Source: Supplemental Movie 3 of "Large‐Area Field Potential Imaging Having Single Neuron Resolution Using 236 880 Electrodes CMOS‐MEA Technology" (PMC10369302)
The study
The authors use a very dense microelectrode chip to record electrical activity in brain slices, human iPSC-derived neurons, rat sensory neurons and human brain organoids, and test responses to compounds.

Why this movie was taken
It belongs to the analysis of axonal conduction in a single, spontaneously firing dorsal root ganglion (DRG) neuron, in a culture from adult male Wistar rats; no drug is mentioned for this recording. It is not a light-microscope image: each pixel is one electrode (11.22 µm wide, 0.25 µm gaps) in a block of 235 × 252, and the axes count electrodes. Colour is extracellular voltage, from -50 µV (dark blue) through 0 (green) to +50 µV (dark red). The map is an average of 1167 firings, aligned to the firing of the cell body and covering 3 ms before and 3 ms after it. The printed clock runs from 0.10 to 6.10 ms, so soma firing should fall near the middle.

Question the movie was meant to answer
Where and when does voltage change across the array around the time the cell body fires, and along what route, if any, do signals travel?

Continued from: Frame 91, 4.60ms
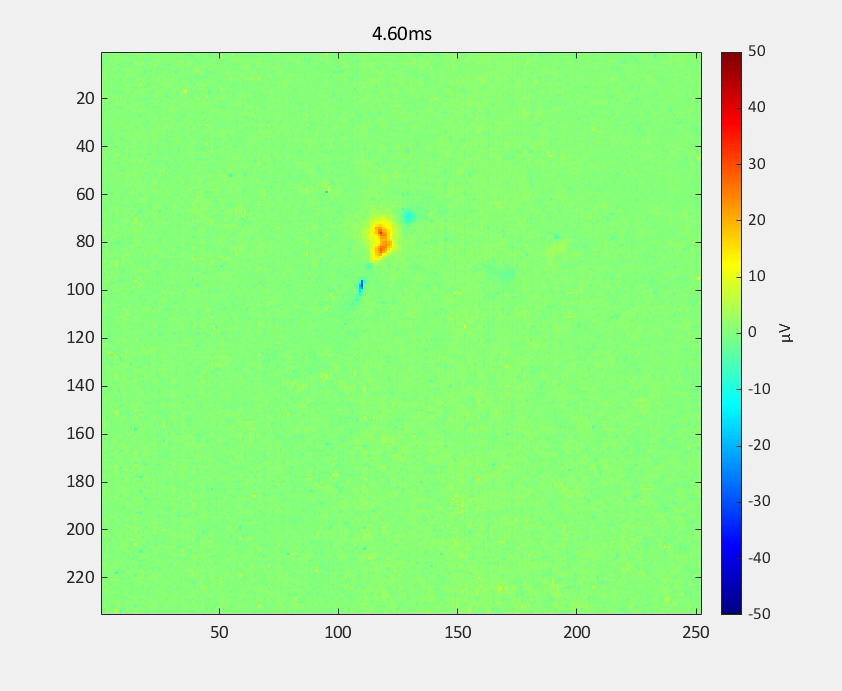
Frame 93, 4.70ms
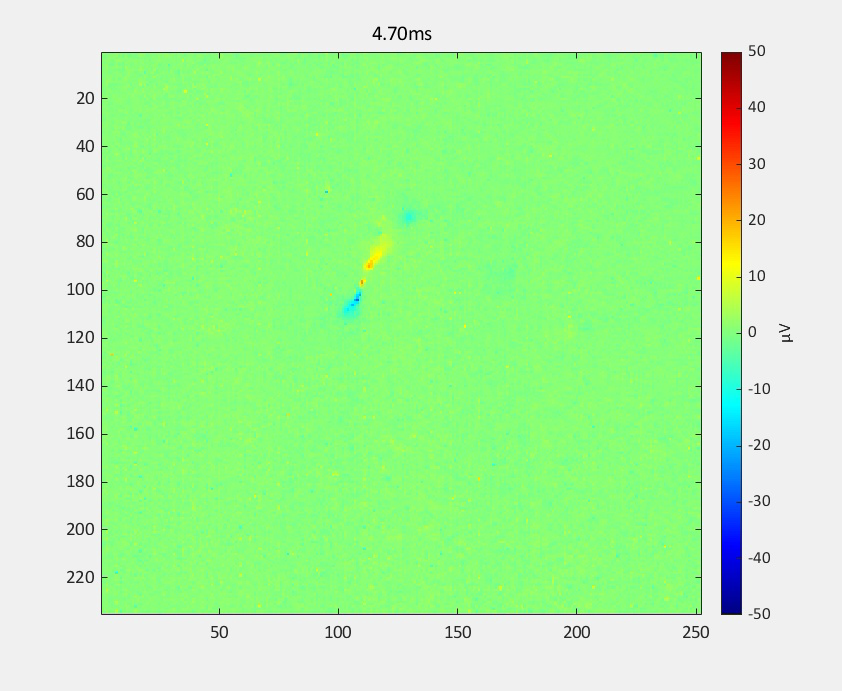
The outgoing spike is entering the thin stretch of neurite that was being charged at 4.60 ms. Taking the sign as inverted, the near end of that narrow line has switched from strongly negative to about +25 µV as its sodium channels opened. The leading edge of the firing zone moved roughly 0.12 mm in 0.1 ms, about 1.2 m/s, so conduction is keeping its pace.

Weak signal remains between this spot and the firing stretch behind it, although the spike has evidently passed through. This supports poorer electrode contact there, rather than a break in conduction.

Ahead, charging continues along the predicted course, from about −35 µV in a narrow line to a broader patch near −12 µV. The broader patch may mean the neurite lies slightly farther from the chip or is thicker; a branch is not resolved.

The bend membrane has dropped below about 10 µV, so its prolonged sodium current is ending. The patch behind it stays near −10 µV, still probably repolarising.

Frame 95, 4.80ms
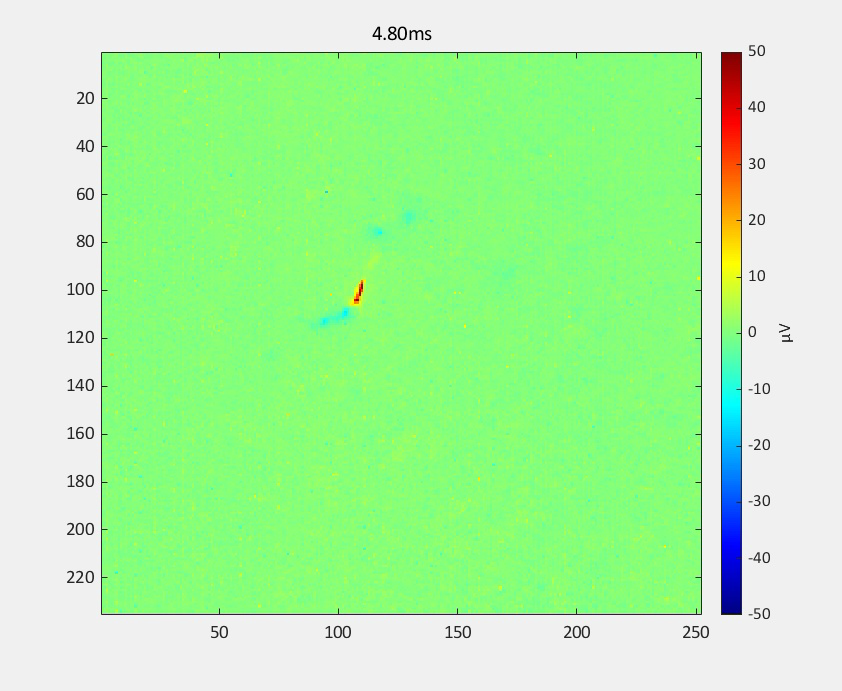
The outgoing spike now fires the narrow stretch of neurite that was charging at 4.70 ms. With the inverted sign, nearly all of that line has switched from as low as about −35 µV to around +50 µV, only two or three electrodes wide. Its front moved roughly 0.1 mm in 0.1 ms, so conduction stays near 1 m/s. Strong signal in both phases supports close contact between a thin neurite and the chip here.

The broader patch ahead has not fired yet. It is still charging at about −10 to −15 µV, and the charging zone now extends sideways from it for roughly 0.15 mm. That is the turn through which the incoming spike left its starting site at 1.20–1.40 ms, so the outgoing spike is approaching the place where the earlier one began.

Behind, the bend membrane has turned from weakly positive to about −10 µV, some 0.3 ms after its peak, as expected if potassium current is now repolarising it. The older patch beyond it is fading, so recovery follows the spike in the same order along the axon.

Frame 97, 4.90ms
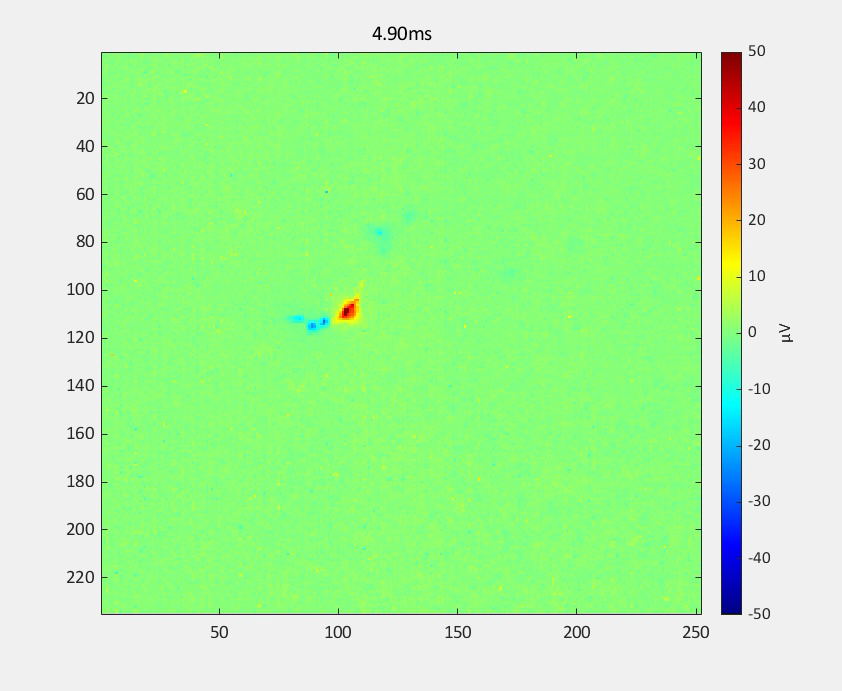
The outgoing spike has left the narrow stretch and now fires the broader patch at the next turn. With the inverted sign, the near part of that patch has switched from about −10 to about +50 µV. The peak moved roughly 0.1 mm in 0.1 ms, still near 1 m/s.

The active zone is about 90 µm across, and it is strong as well as broad. That weakens my suggestion that the neurite lies farther from the chip there; a thicker or swollen segment fits better. Calibre and contact are not the whole story, because the incoming spike gave less than 10 µV on these same electrodes at 1.30 ms. That spike had started only about 0.2 mm away, so it was probably still building up or varied in timing between firings. The narrow stretch has dropped from about 50 to about 10–20 µV, so its sodium current ends quickly.

Ahead, charging deepens to about −25 µV in two spots with a weaker third beyond, probably one neurite with uneven electrode contact. The larger of the two lies on the earlier spike's starting site. Behind, repolarisation fades at the older patch but extends faintly forward along the axon.

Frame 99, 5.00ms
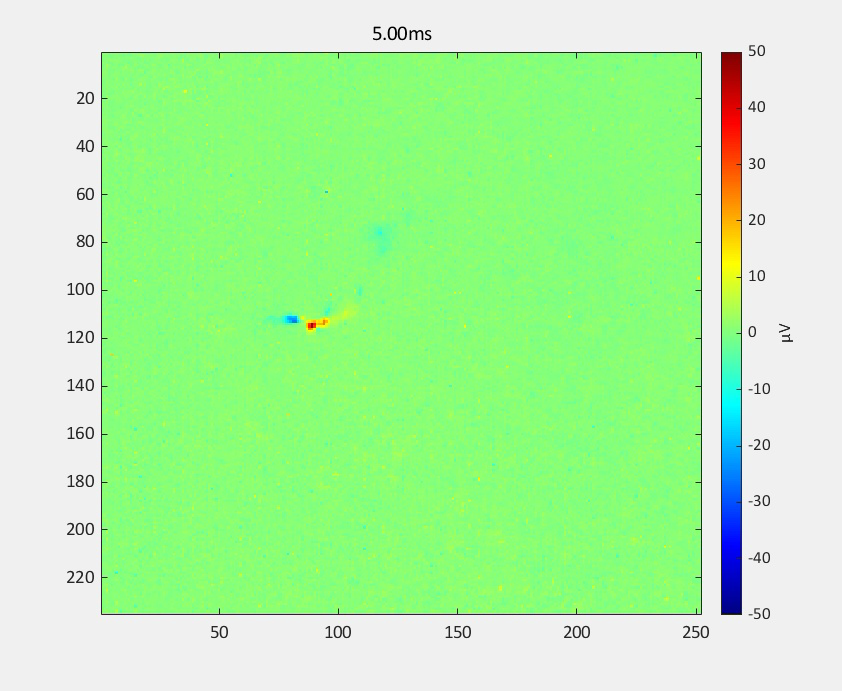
The outgoing spike has reached the spot where the earlier spike began. With the inverted sign, the two charging spots of 4.90 ms have fired, the nearer at about +25 µV and the farther at about +50 µV. The farther one is the patch that led the whole sequence, peaking about 1.9 ms before the soma and now again about 1.9 ms after it. This membrane therefore can start a spike in some firings and be invaded from the soma side in the averaged return.

The peak jumps roughly 0.18 mm and the front about 0.15 mm in 0.1 ms. Conduction may be faster here, near 1.5 m/s, but uneven contact can exaggerate the step.

Behind, the broad patch has dropped from about 50 to below 10 µV and the narrow stretch turns faintly negative, probably repolarising. A faint negative spot about 60 µm to the side lies on the side branch that fired at 1.30 ms, so that branch is probably being charged again. Ahead, the third patch deepens from about −12 to −30 µV, along the path the earlier spike took away from the soma.

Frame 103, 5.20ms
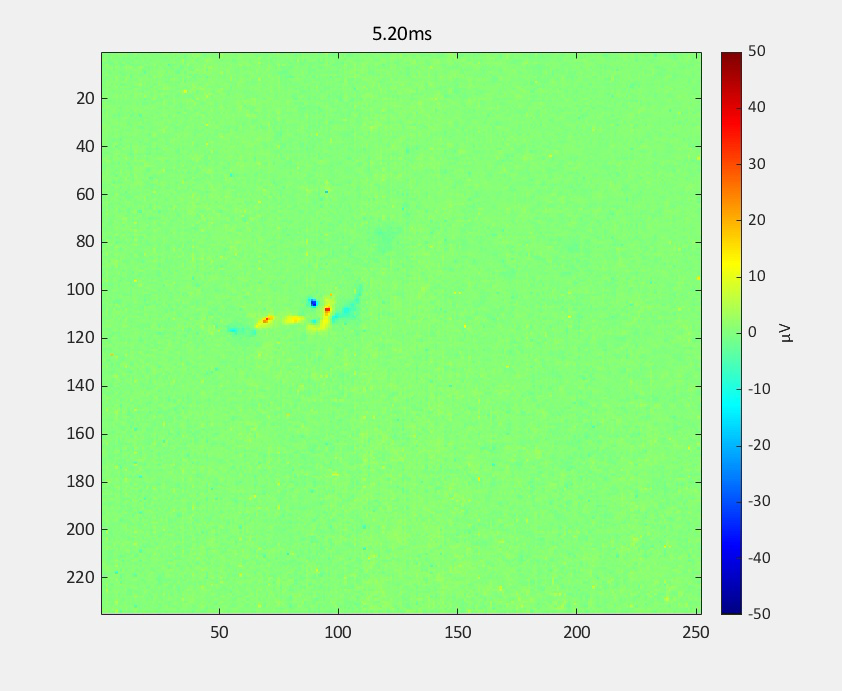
The outgoing spike has divided at the same branch point that the first spike used. With the inverted sign, the side spot charging at 5.00 ms has fired at about +35–40 µV, joined to the main neurite by a weaker positive stretch. A compact spot some 75 µm beyond it has deepened to about −40 µV, on the site that was charged from 1.30 to 1.50 ms. Two passes with the same order support a real side branch and make return current unlikely; whether that spot fires is still to be seen.

The membrane near the fork stays at about 40 µV at 5.10 ms before falling, perhaps because it must charge two daughters. The side branch took 0.1–0.2 ms to cover roughly 60 µm, about 0.3–0.6 m/s. A delay at the fork or a thinner daughter is possible, but steps of 0.1 ms are too coarse to measure it.

The main branch fires onward, its peak covering about 0.22 mm in 0.2 ms. That is about 1.1 m/s, so the faster step was probably uneven contact. Charging ahead is weak, near −8 µV. Behind the fork, the axon turns faintly negative as it probably repolarises.

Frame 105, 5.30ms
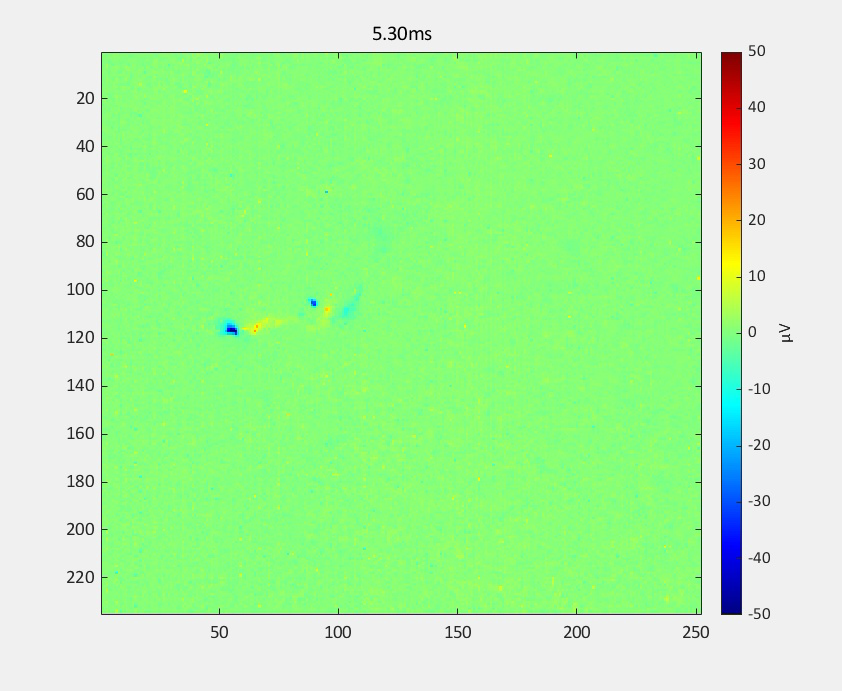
The main branch is still firing toward a strongly charging patch, while its side branch has yet to pass the spike on. With the inverted sign, the main branch's peak drops from about 40 to 25 µV and advances roughly 0.07 mm in 0.1 ms, near 0.7 m/s. One step is too short to establish slowing, but the patch ahead stays in place while deepening from about −10 to around −50 µV. It is the stationary spot of 1.50–1.60 ms, charged again just as strongly. A place where the spike halts in both passes is probably an ending or a swollen segment in close contact with the chip. A similar patch along the axon fired at 4.30 ms, so depth alone does not predict failure.

In the side branch, firing falls from about 40 to 20 µV, yet the compact spot beyond remains near −40 µV and has not reversed. It also held its place on the first pass, so it may be a second ending; a weak point or late firing remains possible. Behind the fork, the main axon stays near −8 µV, probably still repolarising.

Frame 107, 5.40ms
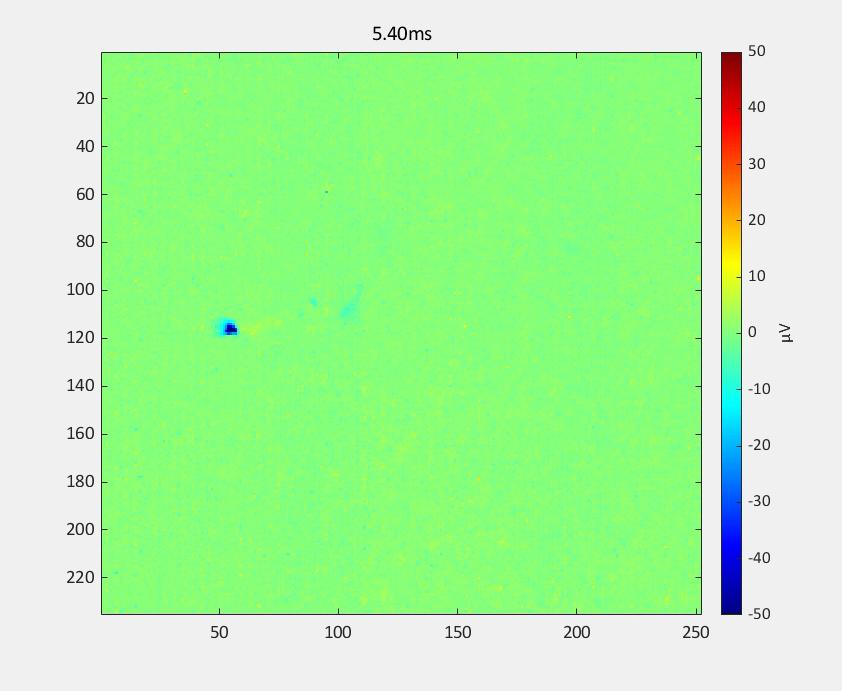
The spike is dying down in both daughter branches without visibly moving on. In the side branch, the firing stretch has returned almost to baseline, and the compact spot beyond it has collapsed from about −40 to −8 µV without turning positive. With the inverted sign, that membrane was charged but shows no sodium entry yet, as expected at a neurite ending or where conduction fails. On the first pass it reversed only faintly and late, so a late reversal remains possible.

In the main branch, firing drops from about 25 to 5 µV, yet the patch ahead stays in place, at or beyond −50 µV over a slightly larger core. Charging that outlasts its visible sodium source suggests poorly detected inward current nearby, or that potassium current, which has the same sign, has joined in. The same patch collapsed and then turned weakly positive after 1.70 ms, so a terminal or growth cone is likely, and late firing is not excluded.

Near the fork, the main axon stays around −8 µV, probably still repolarising.

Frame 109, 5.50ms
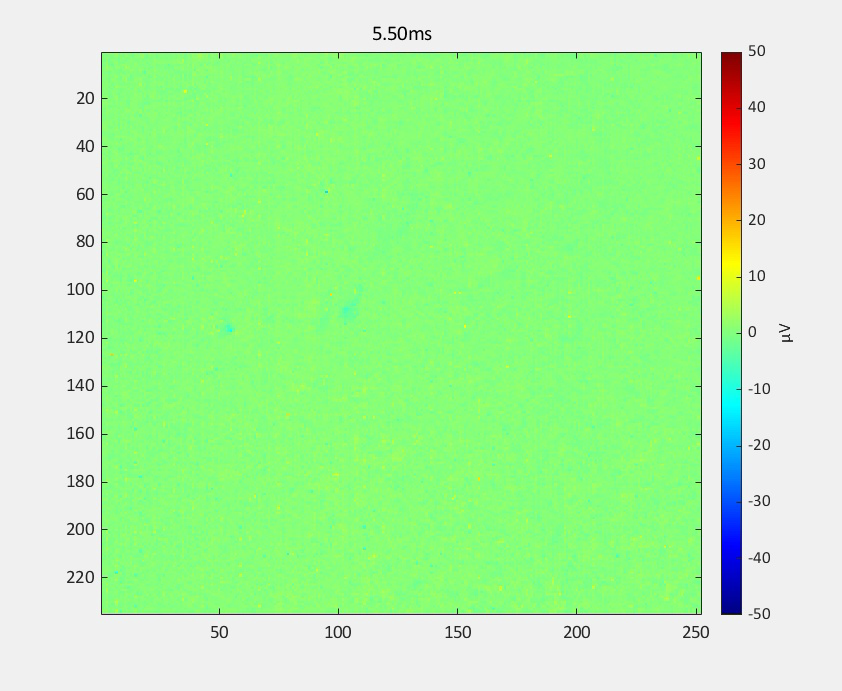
The outgoing spike has reached the end of its visible course. The patch ahead of the main branch collapses from at or beyond −50 µV to about −8 µV in 0.1 ms, without turning positive, and the side branch's spot has faded almost into the background. With the inverted sign, outward charging current has ended at both sites, and no sodium entry is visible beyond them.

So abrupt a collapse argues against my suggestion that potassium current had joined in, since that usually decays more slowly. Endings now fit best, because both sites halted the spike on each pass, although failed conduction or poor contact beyond these points cannot be excluded. The lack of a reversal so far does not show that the endings failed to fire: the first pass had the same pause, at 1.70 ms, before a weak positive phase. With no membrane further on to charge, local sodium current can also be spent on the ending's own membrane and leave little net signal.

Behind, the main axon stays near −8 µV, with fainter negativity extending forward beside it, so recovery probably still follows the spike's path.

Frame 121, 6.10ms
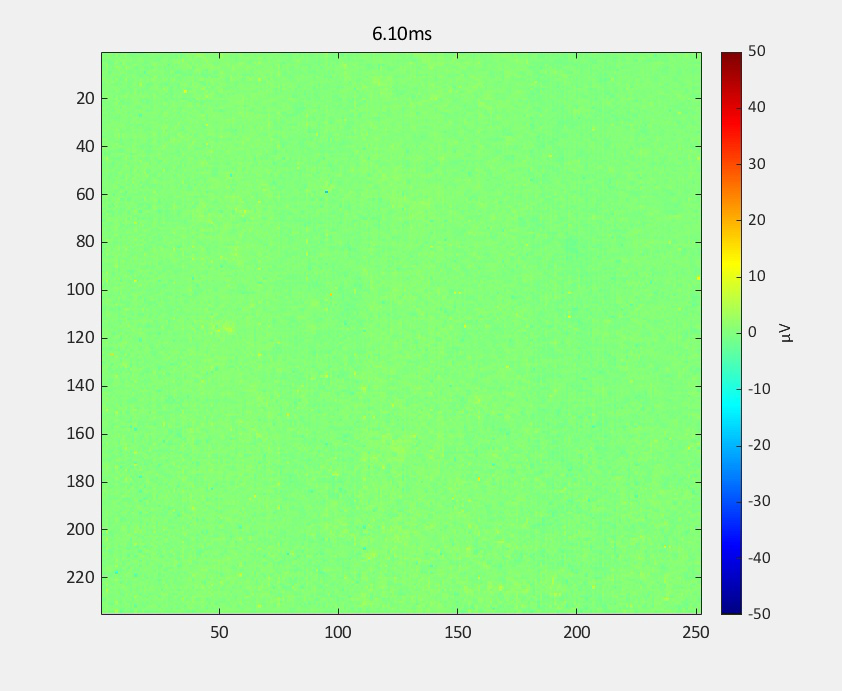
The ending of the main branch gives the spike's last visible response, and then the neuron goes quiet. With the inverted sign, the stationary patch switches from about −8 µV to a core of about +25 µV at 5.60 ms, holds at 5.70 ms, and fades to about +5 µV by 6.10 ms. The reversal was therefore late, as it was at the same patch from 1.80 ms. The side branch's spot does the same at 2–3 µV, also for the second time.

The membrane may have fired weakly, or the charged ending may have passively discharged back into the repolarising axon. The slow decay and lack of movement fit either, and the repeat at both places makes two neurite endings the best reading.

The main axon's negativity disappears, so detectable repolarisation is over. Across the movie, a spike runs from a distal site along one axon to the soma, and after the soma fires a spike runs back along the same axon to the same two endings. The two passes mirror each other around somatic firing, about 1.9 ms before and after it at the starting site. That symmetry suits an average of inward and outward firings at least as well as one spike returning.

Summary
This adult DRG neuron fires spontaneously, and its averaged map shows a spike passing along one axon twice: first toward the soma, then away from it. Each patch of membrane turns negative, then positive, then weakly negative. That is the usual axonal waveform upside down, so the display is very probably inverted: charging ahead, sodium entry, then repolarisation. In another recording from the same study, positive leads negative, which supports this.

After quiet at 0.10 ms, a neurite patch becomes active near 0.7 ms and peaks at 1.20 ms, beside a fork. The spike spreads to a nearby ending, into a short side branch, and along the axon toward the soma at about 1.25 m/s. The soma peaks at 3.10 ms with a broad signal above 50 µV, and fades by about 4.1 ms.

From 3.40 ms a spike runs outward at about 1.15 m/s through the same bends, reaches the starting site and fork at 5.00–5.20 ms, and stops at the same two endings. The main ending charges by 5.40 ms, reverses at 5.60 ms and fades by 6.10 ms.

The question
The movie answers it for timing and route. Voltage changes at the distal site from about 0.7 ms, along the axon until 2.70 ms, at the soma around 3.10 ms, and back along that axon from 3.40 to about 5.60 ms. Every clear spot on the way in lies on the outgoing path, in reverse order, and the two passes are nearly mirror images around somatic firing. A gap of about 0.35 mm next to the soma is almost silent, with only a faint outgoing signal at 3.30 ms.

What the average cannot show is whether both passes belong to each firing. Near the soma they are only 0.7 ms apart, probably too short for one axon to recover. A mixture therefore fits better: in some firings the spike starts distally, in others at or near the soma. The inward signal is about two-thirds as strong as the outward one on average, which could mean fewer inward firings, though timing jitter also weakens an average. A second neuron firing in lockstep along the same electrodes is unlikely.

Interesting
1. The same axon conducts both ways (1.20–2.70 and 3.40–5.20 ms). The neuron may have two initiation sites, or the spike may reflect from the soma, as in a C-fibre model (PMC4686302). I am confident of the shared route and fairly confident of a mixture. Sort the 1167 firings by whether the distal site or the soma leads: a mixture gives one direction per firing, reflection gives both.

2. Spikes can start about 1.3 mm or more from the soma, beside a fork near two endings. This could be ectopic firing, known in injured sensory neurons, or a newly formed initiation zone. Confidence is high that this site leads and moderate for the cause. Stain sodium channels, then apply tetrodotoxin there; only inward firings should vanish.

3. Two stationary spots charge strongly, then reverse weakly and late, on both passes (1.50–1.80 ms and 5.30–5.60 ms). They are probably endings or growth cones with weak sodium entry, or membrane passively discharging. Confidence is good for endings and low for mechanism. Image the morphology, record calcium, and block sodium channels only at the ending.

